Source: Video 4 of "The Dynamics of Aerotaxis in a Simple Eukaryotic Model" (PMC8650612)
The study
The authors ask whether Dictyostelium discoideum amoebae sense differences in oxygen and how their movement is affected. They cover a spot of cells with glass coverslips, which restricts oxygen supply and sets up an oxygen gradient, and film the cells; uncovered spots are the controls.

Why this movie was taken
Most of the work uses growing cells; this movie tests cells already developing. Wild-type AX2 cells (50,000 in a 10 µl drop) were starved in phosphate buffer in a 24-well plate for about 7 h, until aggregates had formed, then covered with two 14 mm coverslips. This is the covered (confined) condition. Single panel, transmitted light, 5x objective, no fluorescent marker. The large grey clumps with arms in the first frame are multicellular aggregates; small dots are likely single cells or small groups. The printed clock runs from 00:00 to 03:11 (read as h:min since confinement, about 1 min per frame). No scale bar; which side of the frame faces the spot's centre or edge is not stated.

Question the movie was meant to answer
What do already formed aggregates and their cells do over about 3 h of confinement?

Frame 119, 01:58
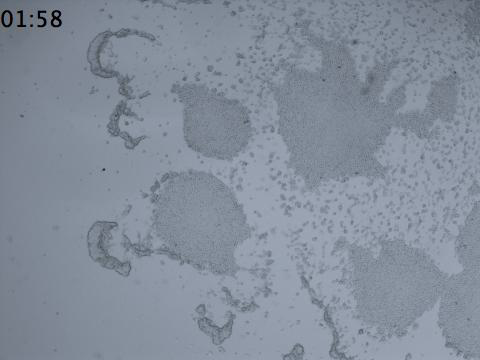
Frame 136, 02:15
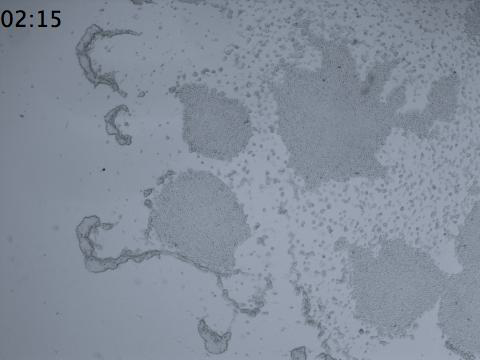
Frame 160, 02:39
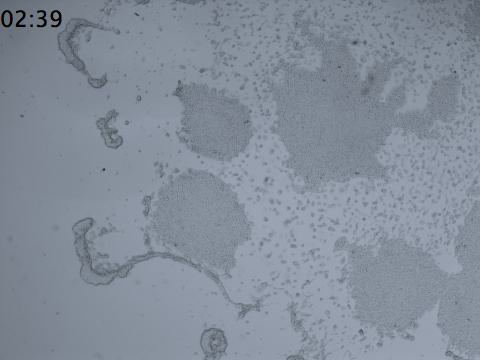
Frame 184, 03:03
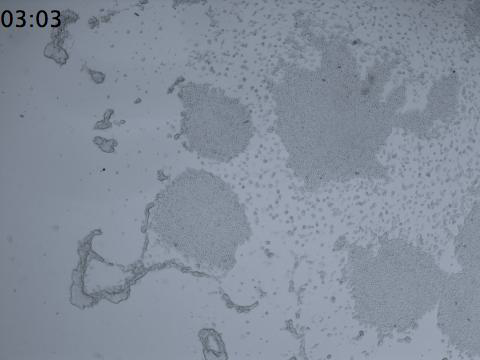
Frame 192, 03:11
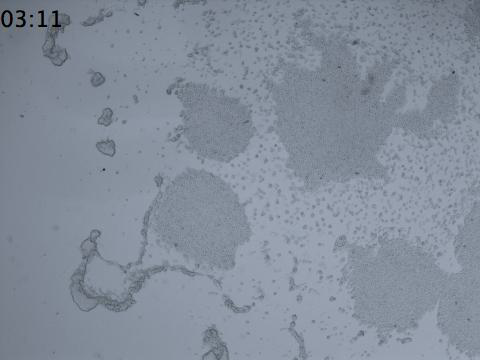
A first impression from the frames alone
The knobbly state may travel along one continuous collective instead of flickering independently. Seen in frames: the arc's upper limb is knobbly at 02:27 and smooth by about 02:38. The margin of the lower bend is beaded at 02:49, when the cord beside it is still mostly smooth. At 02:54 the bend is largely smooth and the adjoining cord is beaded. By 03:00 the beading lies nearer the core, where the cord later parts, and at 03:11 a stretch beside the bend is beaded again. The order from bend to near cord to far cord over about 10 min looks like a disturbance passing along the collective. Established knowledge: cAMP relay waves make Dictyostelium cells briefly round up and then elongate. Inference: a slow relayed wave of contraction or loosened contact could run from the escaped front back toward the core. The notes called these changes independent, and this sequence partly disagrees. The sampling is sparse and chance order remains possible.

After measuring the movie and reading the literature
One loosening wave crosses one escaping amoeba group
In one oxygen-starved group of Dictyostelium amoebae, a knobbly, loosened-looking patch ran once from the leading bend back along the trailing cord within about ten minutes, faster than the visible texture moved; it was not seen to repeat, and its cause was not tested.

What is missing comes first. The cause could not be tested: there is no cAMP reporter, mutant, drug or unconfined time-lapse, and the only other movie with similar groups has 18 min between frames. The claim that the knobbly state generally travels came out negative. Only 1 of 3 episodes in this collective, and 1 of 2 collectives measured, show travel; the upper arc gave p=0.38-0.74, and with the one event masked the rest of the kymograph has no significant direction.

What remains is one event. When oxygen supply is restricted, preformed Dictyostelium aggregates loosen and parts crawl out as arcs and cords. At full frame rate the bend of one arc is beaded in frames 169-171, the join with its cord in 172-173, the near cord in 174-175 and farther cord in 176-178, while the bend becomes smooth again.

I traced the outer margin in every frame and measured texture disorder in a strip behind it. A sloped band moves rearward at about 12 px per minute. In shuffled-block tests over the whole period 132-192, 11 of 12 combinations of strip depth and detrending gave p<0.05 and 1 gave p=0.09; none favoured the forward direction. The cord alone also shows it (p=0.02). Against this, a separate version gave p=0.056-0.076, simpler edge measures gave no clean band, one peak-time span was not significant, and the event was seen before testing. Drift and focus do not explain it.

The visible texture shifted only about 0-0.5 px per frame, and the same tracker recovered injected shifts of 2-12 px in at least 97% of cases. Tracking was poor in the beaded stretches, so individual cells were not followed. Two stretches of cord swelled and narrowed again, most clearly 8-15-7 px; others changed little, and the one nearest the bend stayed wide.

The paper's text, Figure 6, Figure 4 and supplement describe loosening and directed movement but no such pulse. Rearward cAMP or optical-density waves in streams and slugs are well known (PMC6478855). A relayed signal is the leading inference, but published waves are faster and recur every few minutes. Mechanical slackening from the reshaping bend remains a serious rival, and chance order is not fully excluded. Verdict: probably a real single pulse in one group, a possible new setting for a known kind of wave, not shown to recur, mechanism untested.

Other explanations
1. Mechanical slackening started by the remodelling bend (about 30%). For: it begins where the bend is reshaping; the cord moves several pixels sideways; swelling is clear only near the bend; it happened once. Against: the bend smooths again behind the pulse; the cord alone shows travel (p=0.02). Not excluded; untested.
2. Independent flicker in chance order (about 20-25%). For: 1 of 3 episodes and 1 of 2 collectives show travel; one analysis version gives p=0.056-0.076; post hoc choice of event. Against: frame-by-frame continuity, full-window p<0.05 in 11 of 12 analysis settings.
3. Lumps carried along the cord (<5%). Texture shift about 0-0.5 px/frame against 12-15, with a positive control.
4. Focus, drift or compression (<5%).
5. A field-wide cue reaching parts at different times (about 10%, overlaps with the leading cause). For: separate small group and ball roughened at about 172-180. Against: no matching change in the core.
Mechanism percentages overlap and are judgements, not measurements.

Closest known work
Nearest: PMC6478855 (opened, passages): cAMP and light-scattering waves in streams, mounds and slugs, tip to rear in slugs, about 200 um/min, 4-5 min period in new slugs. Same: a rearward wave through a migrating collective. Left as new: one apparently slower knobbly pulse in a group dispersing under confinement, seen once.
PMC6345914 (opened, passages): cAMP waves in streams and mounds, 2.5-5.6 min period, fading in slugs; no hypoxic dispersal in those passages.
PMC8378850 (opened, passages): hypoxia-driven ring, about 1 um/min, a wave of cell density; no pulse inside a cohesive group in the passages read.
PMC9925768 (opened, passages): oxygen-dependent, continually deforming adhesive aggregates; no travelling pulse in the passages read.
PMC7213982 (abstract only): travelling bands of cells by contact following; bands of moving cells, not a state passing through a cord.

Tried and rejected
Contour roughness, tangential fraction and tangential energy: fixed geometry dominated, no clean slope; two runs around it failed or timed out. Repetition in the same collective: 1 of 3 episodes only; rest of the kymograph null once the event is masked. Same measure on the upper arc: null. ~19 min recurrence and front-to-bend lag: not significant. Ball roughness score did not isolate its visible knobbly phase, though solidity fell from 0.96 to 0.81 over frames 172-178. Earlier arc frames 80-121: no evident run by eye, not measured.

